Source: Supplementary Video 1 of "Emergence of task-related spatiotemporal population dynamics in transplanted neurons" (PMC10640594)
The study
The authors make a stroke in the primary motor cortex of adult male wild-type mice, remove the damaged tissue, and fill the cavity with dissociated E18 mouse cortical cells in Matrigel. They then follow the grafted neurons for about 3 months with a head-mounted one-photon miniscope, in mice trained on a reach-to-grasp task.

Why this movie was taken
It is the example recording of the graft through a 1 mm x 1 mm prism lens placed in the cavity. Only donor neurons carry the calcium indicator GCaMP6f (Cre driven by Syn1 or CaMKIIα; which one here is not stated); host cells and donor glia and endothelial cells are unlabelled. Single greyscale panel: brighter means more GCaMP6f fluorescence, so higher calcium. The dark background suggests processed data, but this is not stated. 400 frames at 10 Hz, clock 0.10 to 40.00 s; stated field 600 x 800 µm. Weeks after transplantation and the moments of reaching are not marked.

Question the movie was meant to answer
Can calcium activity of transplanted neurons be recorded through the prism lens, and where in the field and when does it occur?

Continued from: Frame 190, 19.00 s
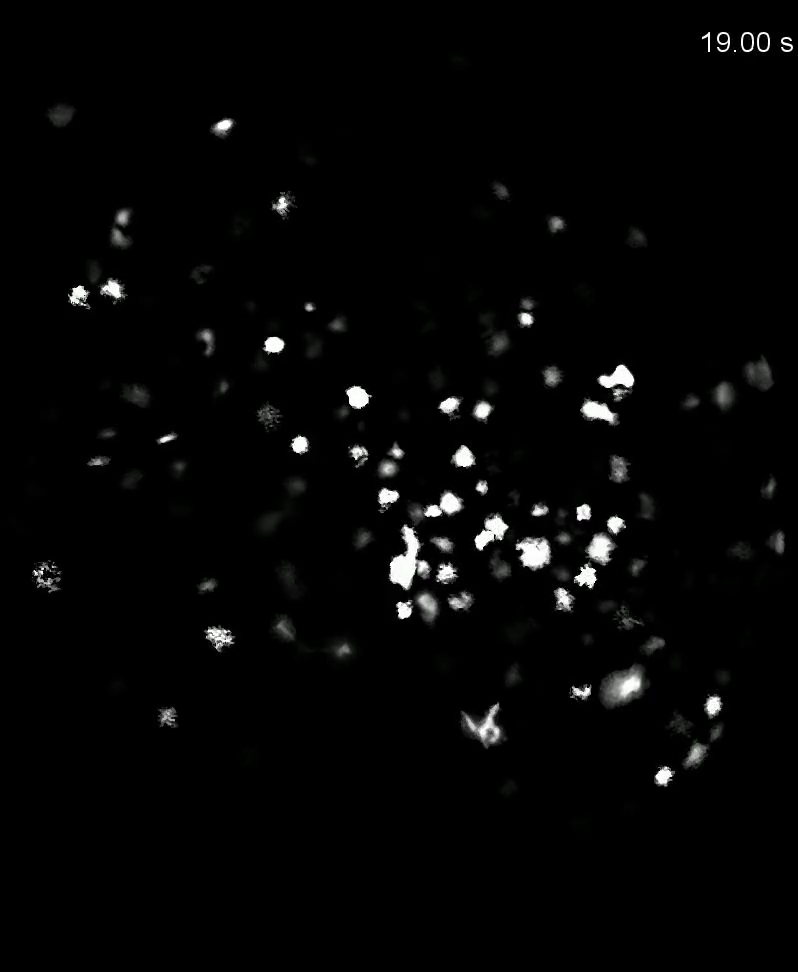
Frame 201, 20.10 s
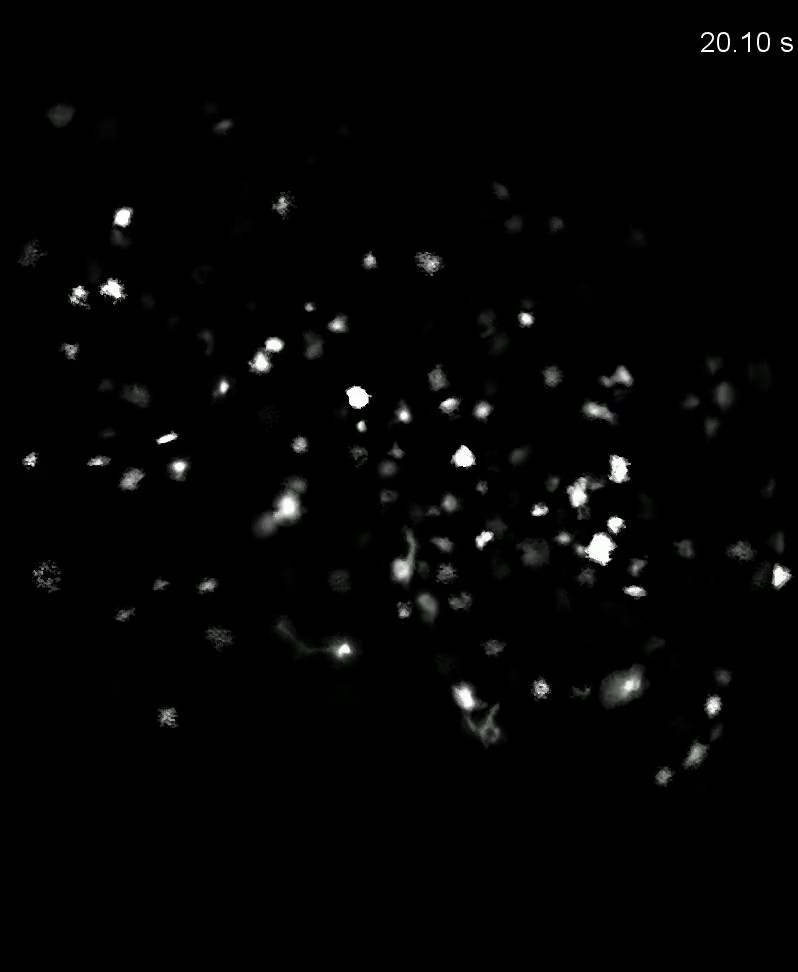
The central group's dense burst breaks up as its neurons decay at different rates. One large member fades from saturation by 19.4 s. The curved-process neuron's very large signal decays smoothly after 19.0 s with its usual time constant near 0.4 s, so its longer saturated plateau, lasting at the soma to almost 20.0 s, reflects the size of one event rather than a longer spike train. Two central neurons stay saturated throughout.

Other donor neurons take over in steps. The cell abutting the branched neuron goes from dark to saturated between 19.2 and 19.4 s, while its neighbour remains well below its earlier peak, further evidence that they are separate cells. By 19.7 s the neuron with the thin neurite flares, and its process can be traced toward the forked profile. That profile is only fading from its own flash at 16.7 s and does not respond to the flare, again pointing to another cell. By 20.1 s, one fading cell near the band re-saturates as a neighbour and cells at opposite margins surge, perhaps through shared drive.

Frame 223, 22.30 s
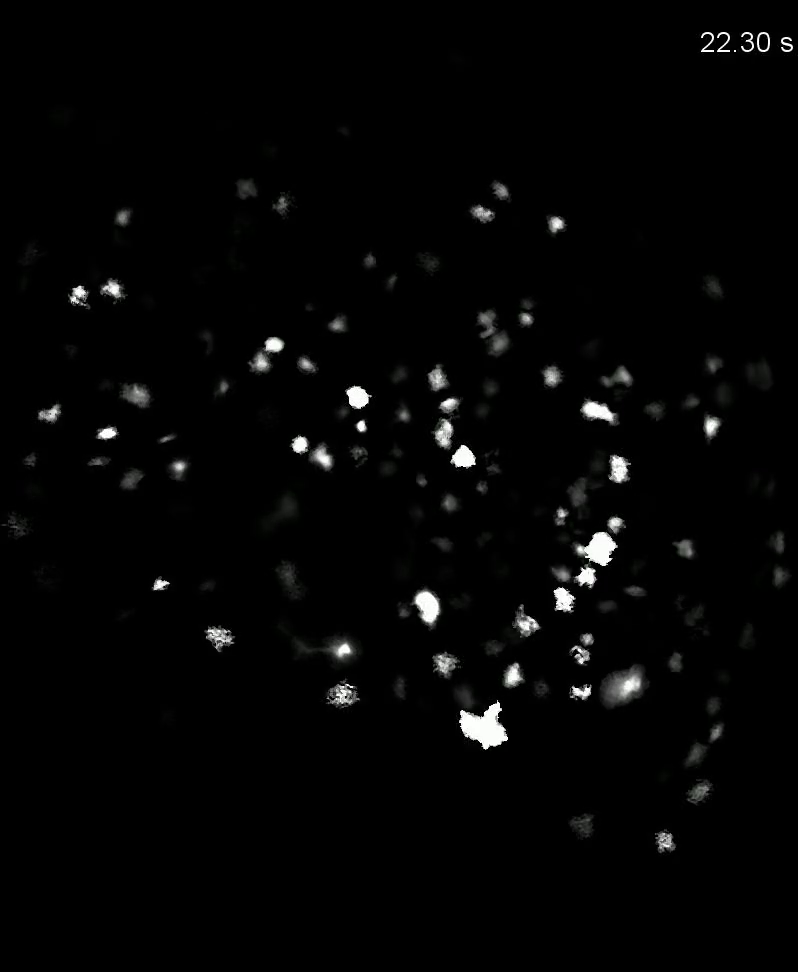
The grafted neurons pass through two bursts separated by a lull, and the second recruits only part of the first group. The first is graft-wide: from 20.1 to 20.7 s about a third of all detected donor neurons gain signal. By 20.5 s the branched neuron, the cell abutting it and the wide patch all surge, suggesting a brief shared drive. The curved-process neuron is dimming then, but fires again by 20.8 s with two close neighbours. That delay fits either later input or relay through graft synapses, which this movie cannot separate.

Many of these cells decay by 21.6 s, the branched neuron almost to darkness. The abutting cell fires on its own at 21.6 to 21.7 s. The branched neuron then reactivates strongly by 21.9 s, as a large band cell re-saturates and several neurons between them brighten; by 22.3 s more band cells join. The abutting cell and the wide patch only fade during this second burst, so earlier co-activity does not bind these cells into a fixed ensemble. The curved-process neuron also falls silent, while its large neighbour fires again by 22.3 s, further evidence that adjacent grafted neurons share some inputs but not all.

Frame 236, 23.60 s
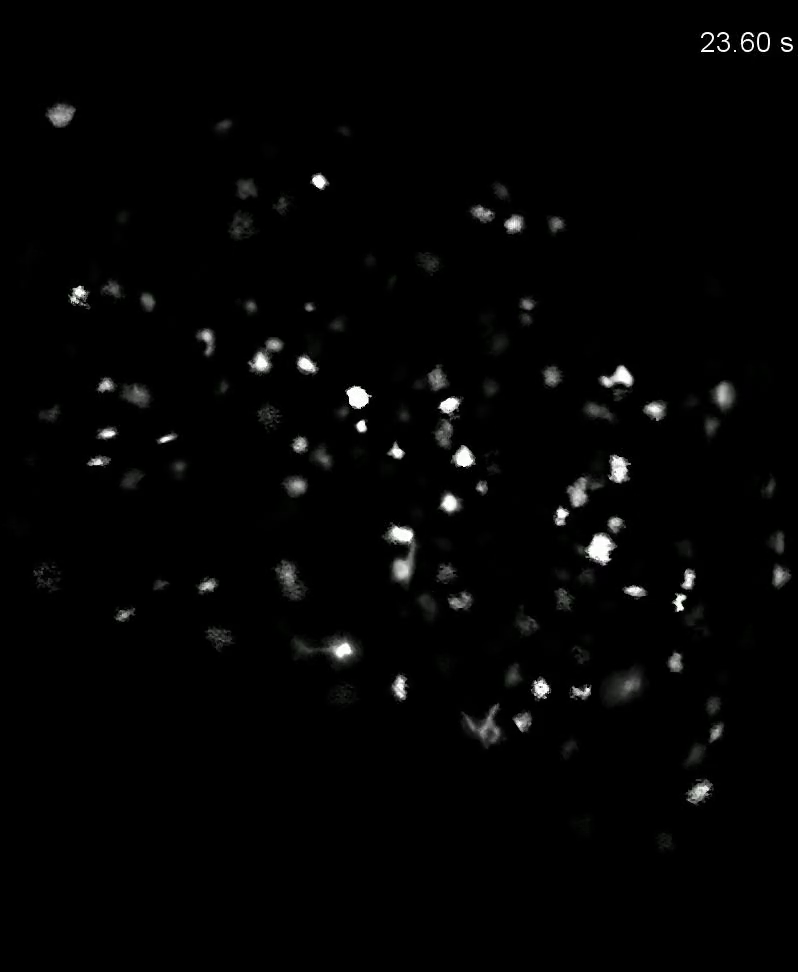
Firing passes from band neurons to other small, staggered sets of grafted neurons, with no broad common onset. Several cells beside the large band cell fade by 23.2 s while it stays saturated, and others along the band rise at 22.7, 23.2 and 23.4 s. A margin neuron that was almost undetectable at 22.3 s becomes active by 23.6 s.

The patch at the far end of the curved process lights by 23.2 s and stays bright while the curved-process soma is nearly dark, so it is very probably a separate neuron, as suspected earlier. The curved-process neuron itself has a moderate burst at 22.5 s, decays, then fires again, somewhat more strongly, by 23.6 s, perhaps through input shared with that neighbour or a connection between them. Its large neighbour meanwhile falls almost silent.

The branched neuron's decay again reveals its darker centre and processes. The neuron with the thin neurite flares by 23.6 s and its process brightens in step, but the forked profile beyond it stays dark, so that profile is more likely another cell than a distal branch.

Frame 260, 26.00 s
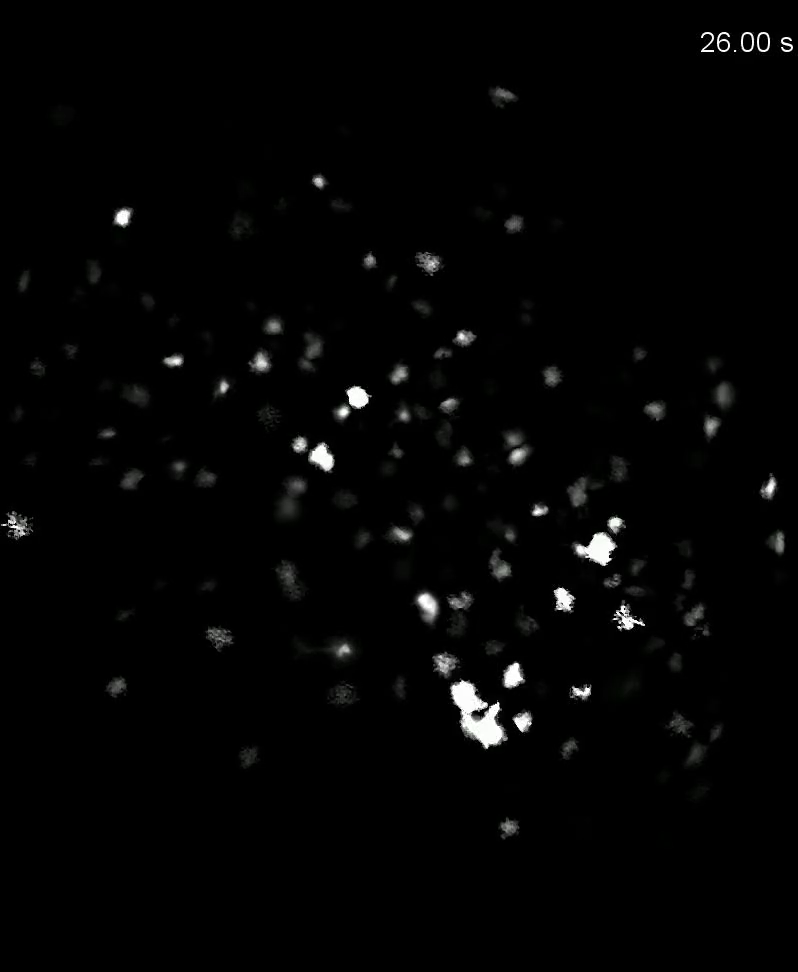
A recurring subset of grafted neurons fires twice, about two seconds apart, and recruits an extra member the second time. By 24.0 s the branched neuron jumps to saturation, soma and processes together, as a cell beside the curved-process neuron flares and the large band cell and its neighbours are bright. All three main cells decay; the branched neuron is almost dark by 25.2 s and still dark at 25.6 s. By 26.0 s they surge again within 0.4 s, now with the cell abutting the branched neuron, which stayed silent at 24.0 s. Repeated pairing across a lull fits a shared drive, from host axons or graft synapses, that brings different cells to threshold each time.

Other donor neurons do not follow this pattern. The curved-process neuron dims by 24.0 s and is almost dark by 26.0 s, while the patch at its tip stays bright much longer, further supporting a separate cell. The neuron with the thin neurite fades over two seconds at the same rate as after its other events, with a time constant near 2 s. That slow fall therefore probably reflects how this cell clears calcium, not a tapering of its firing.

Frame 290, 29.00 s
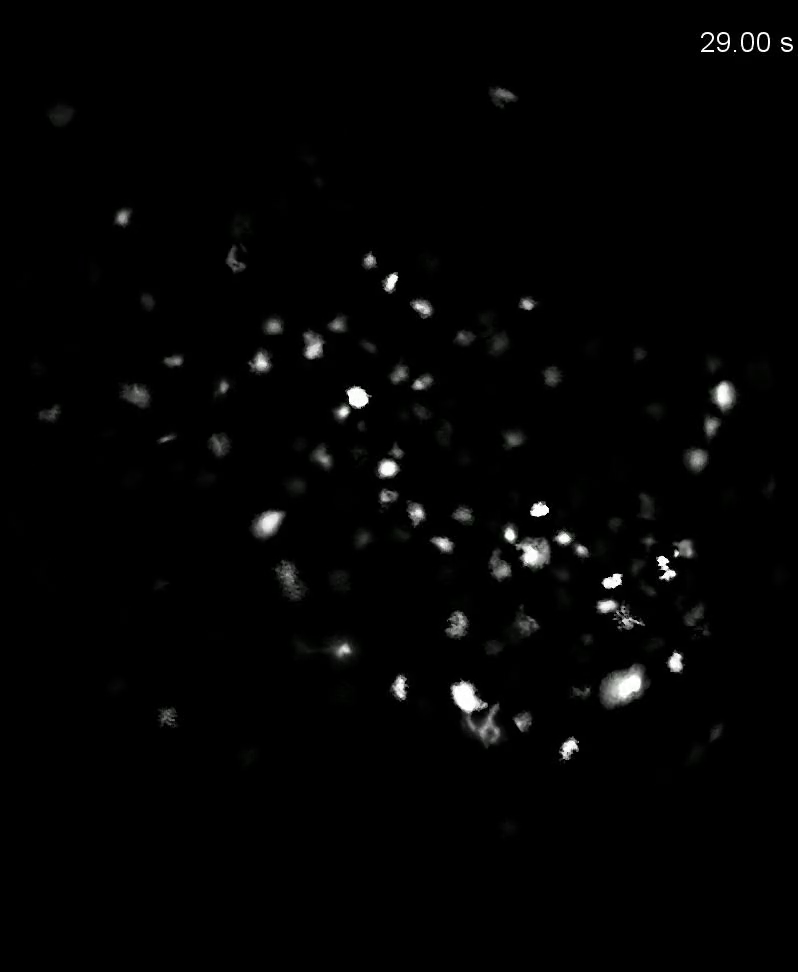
The recurring subset of grafted neurons stops firing, activity falls to a lull near 28.0 s, and a new burst recruits a different combination. The cell beside the curved-process neuron dims first, the branched neuron and its abutting cell lose most of their signal by 27.0 s, and the large band cell fades last; all are almost dark by 28.0 s. One elongated neuron instead peaks at 27.0 s, so the decline is not a general brightness change.

Two adjacent band neurons surge by 28.5 s. The branched neuron and its abutting cell fire together at 28.6 s, as they did at 26.0 s; the branched neuron then decays while its neighbour stays saturated. By 29.0 s others along the band, several margin cells and a wide profile at the band's far end, probably the earlier wide patch, join them. The large band cell and the cell beside the curved-process neuron stay silent, so only part of the subset returns. Shared drive is again likely, with each cell's response perhaps depending on its own inputs and recent firing.

The neuron with the thin neurite decays slowly, then gains signal in small steps near 28.0 and 28.7 s.

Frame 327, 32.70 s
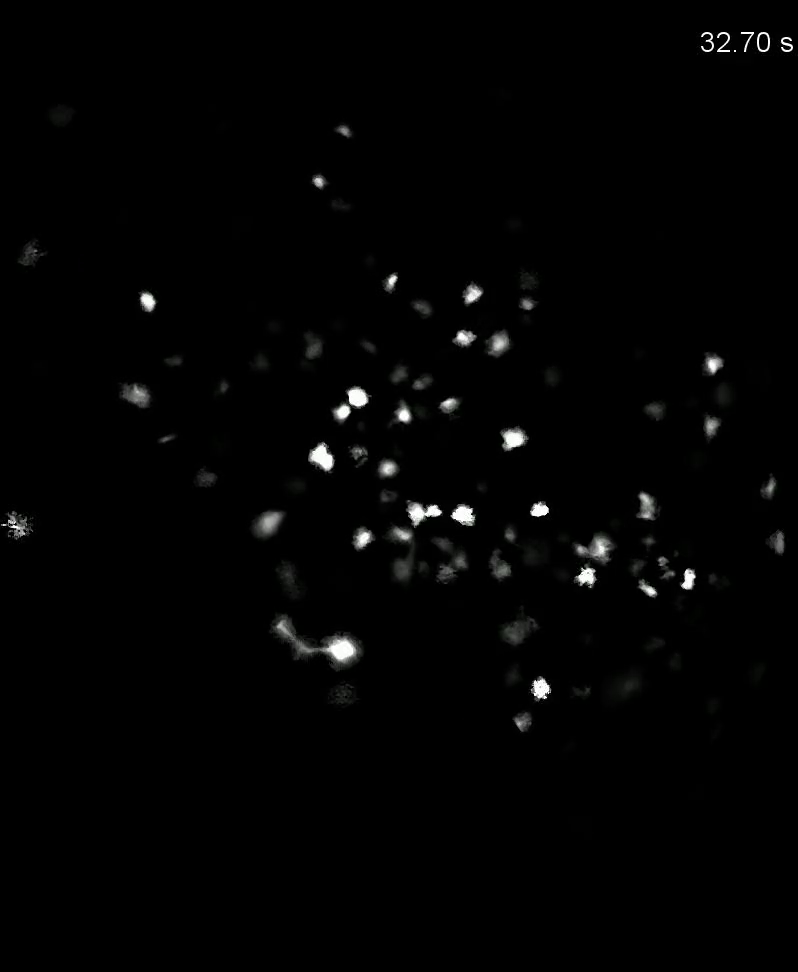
The burst ends unevenly and firing shifts back toward the central group. The cell abutting the branched neuron fades by 30.2 s and both then stay almost dark, while the wide patch dims over more than three seconds with its usual time constant near 1.4 s, as expected if it simply stops firing and clears calcium slowly.

The curved-process neuron begins to fire at 29.1 to 29.3 s, saturates from 29.7 to about 30.5 s, dims, then bursts to saturation again at 31.4 s and more weakly at 32.2 s. By 32.7 s its soma is dim while the tip patch is brighter, again indicating a separate cell. Three central neighbours are active together at 30.9 s, fade unevenly, then surge jointly at 32.7 s as two band neurons ignite, perhaps through shared drive.

The neuron with the thin neurite is saturated from 29.1 s, and its process brightens in further steps as it keeps firing. The forked profile beyond it stays dark through most of this strong firing and lights only between 32.4 and 32.7 s. Since it also fired alone at 16.7 s, it is probably another cell, perhaps sharing an input at this moment.

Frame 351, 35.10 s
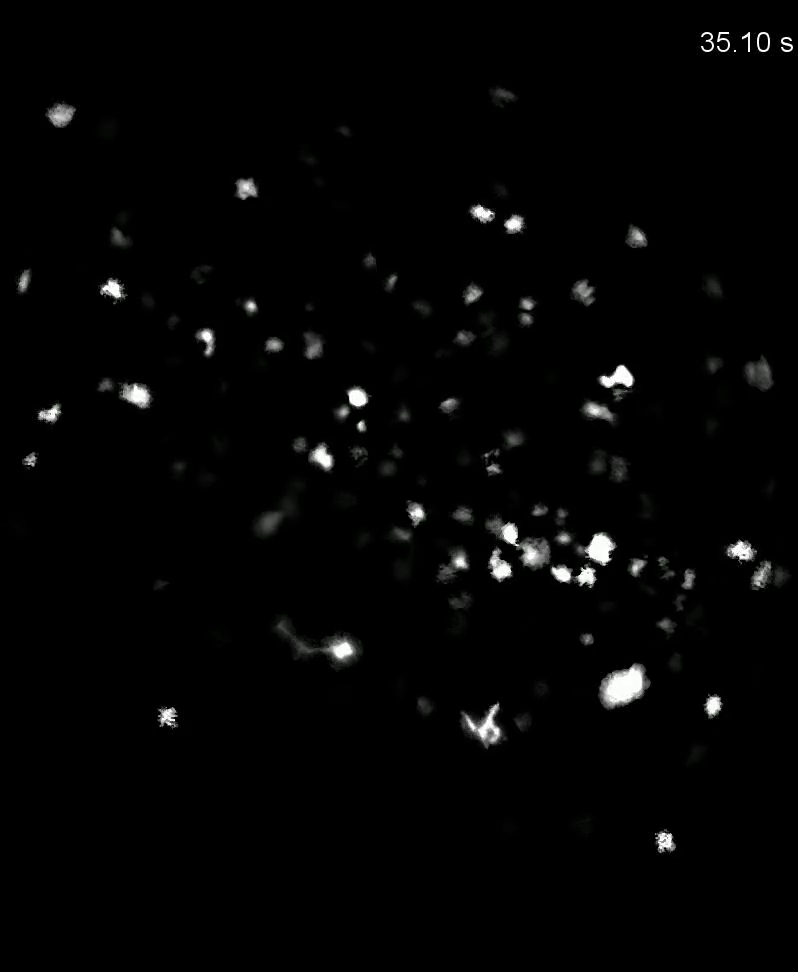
A few jointly active grafted neurons give way to recruitment across the whole graft, comparable in spread to that at 15.2 s. Two cells between the central group and the band, probably part of the set at 9.3 s, saturate by 33.5 s. Their large neighbour jumps by 33.9 s, falls, then re-saturates by 34.7 s while they stay bright, so membership recurs but burst timing differs.

The wide patch then fires strongly by 34.7 s. Between 34.7 and 35.1 s, separated neurons at opposite margins, the large band cell and the branched neuron all surge, the branched neuron with its diverging processes resolved. The compact set is already fading, so brightness is not simply rising everywhere. Widespread host input or recurrent graft synapses could provide the drive; the earlier local burst need not have triggered it.

The curved-process neuron fires only briefly, near 33.1 and again at 34.2 s. The forked profile peaks at 32.9 s and then fades, while the thin-neurite neuron gains signal once more at 33.6 s. Each then decays at its own rate, near 1.5 and 2 s, which is what two separate cells would do.

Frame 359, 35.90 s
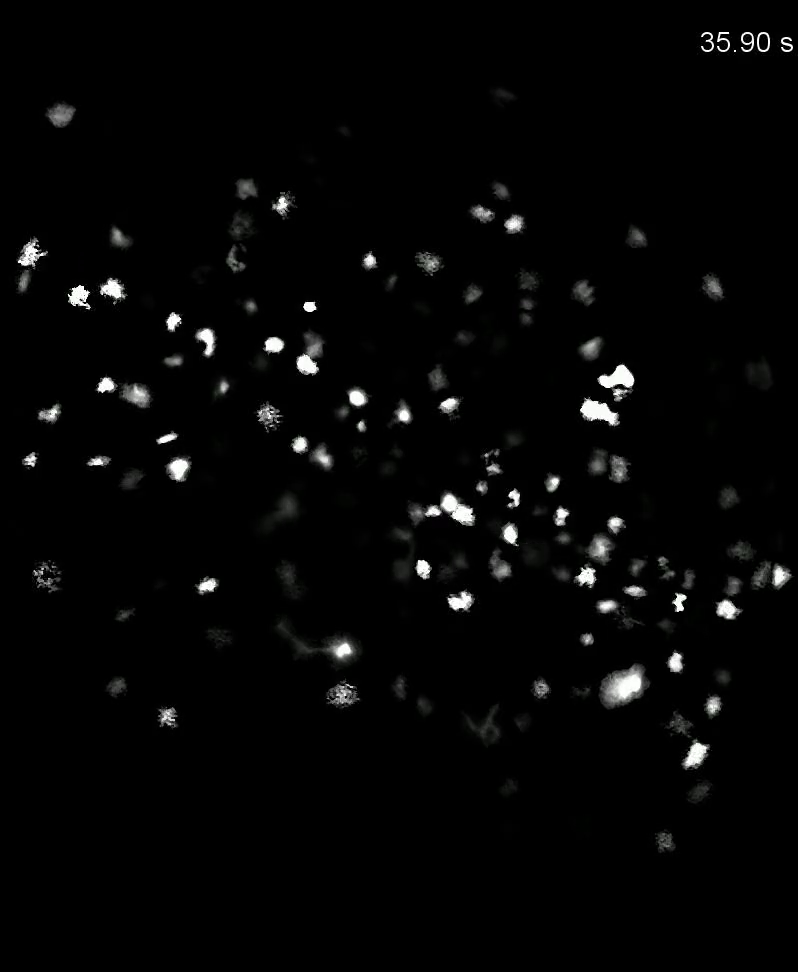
The graft reaches its broadest recruitment so far, and the surge at 35.1 s now looks like only its first phase. Instead of one common onset, donor neurons join in steps: a few by 35.4 s, several band and margin cells by 35.6 s, then dozens across both sides and the central group by 35.8 to 35.9 s. Many jump from near-darkness within 0.1 to 0.2 s. This scattered order shows no clear travelling front; a sustained barrage from host axons, or recurrent excitation through graft synapses, could bring neurons to threshold at different times.

Early participants are already dropping out. The branched neuron decays from 35.2 s, the large band cell fades, and the wide patch dims slowly, perhaps through adaptation or inhibition. One margin cell dims by 35.6 s, then re-saturates by 35.9 s as its neighbour peaks, so some cells fire twice. The curved-process neuron manages only a weak event near 35.4 s, soma and process together, while the thin-neurite neuron stays bright.

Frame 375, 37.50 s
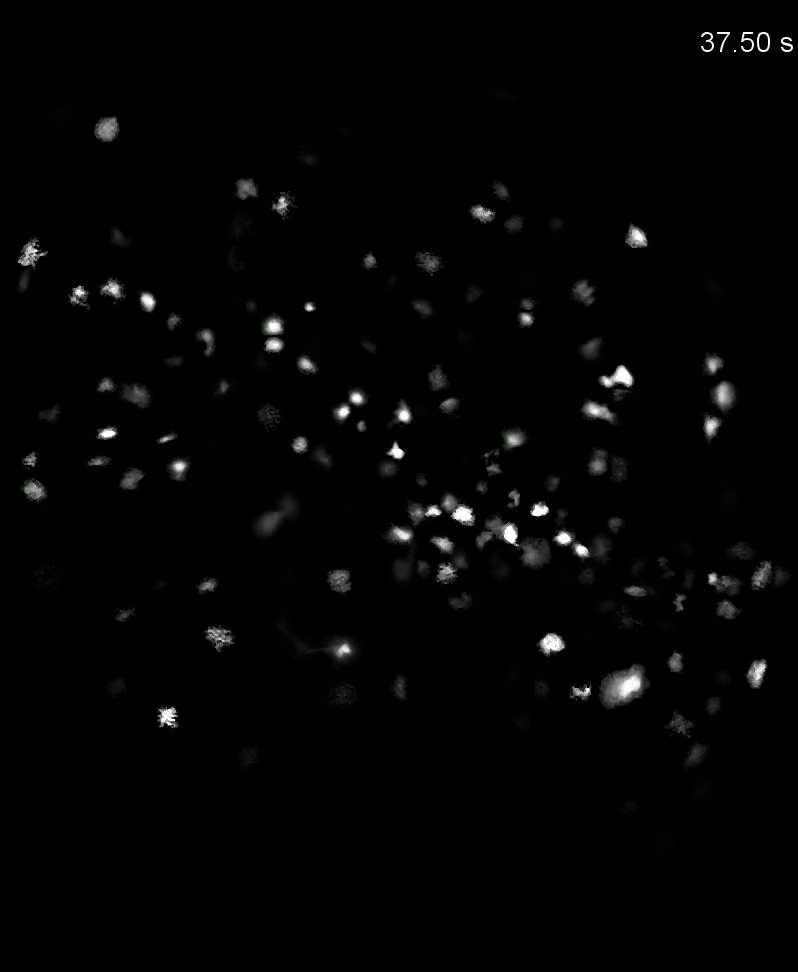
The graft-wide recruitment winds down over about a second while part of the compact set between the central group and the band fires again. One of its smaller members saturates by 36.2 s with an adjacent cell that was quiet at 33.5 s, whereas the other, active at 9.3 and 33.5 s, only keeps fading. The large cell beside them rises at 36.0 s but saturates only by 36.7 s, then fades first. The large cell and the first small one have now fired together near 9.3, 19.0, 33.5 and 36.2 s, with changing partners, so a recurring shared input or local coupling is more likely than chance.

Elsewhere most margin and band neurons dim gradually as calcium is cleared, but separate cells keep starting: two adjacent margin neurons by 36.7 s, another margin cell by 37.2 s and one near the wide patch by 37.5 s. Such staggered onsets argue against a graft-wide shutdown.

The branched neuron gives a second event at 36.0 s, then goes dark. The curved-process neuron fires at 36.5 s and more weakly at 37.0 s, while its tip patch brightens afterwards, by 37.3 s, again behaving as a separate cell. The wide patch wanes only slowly.

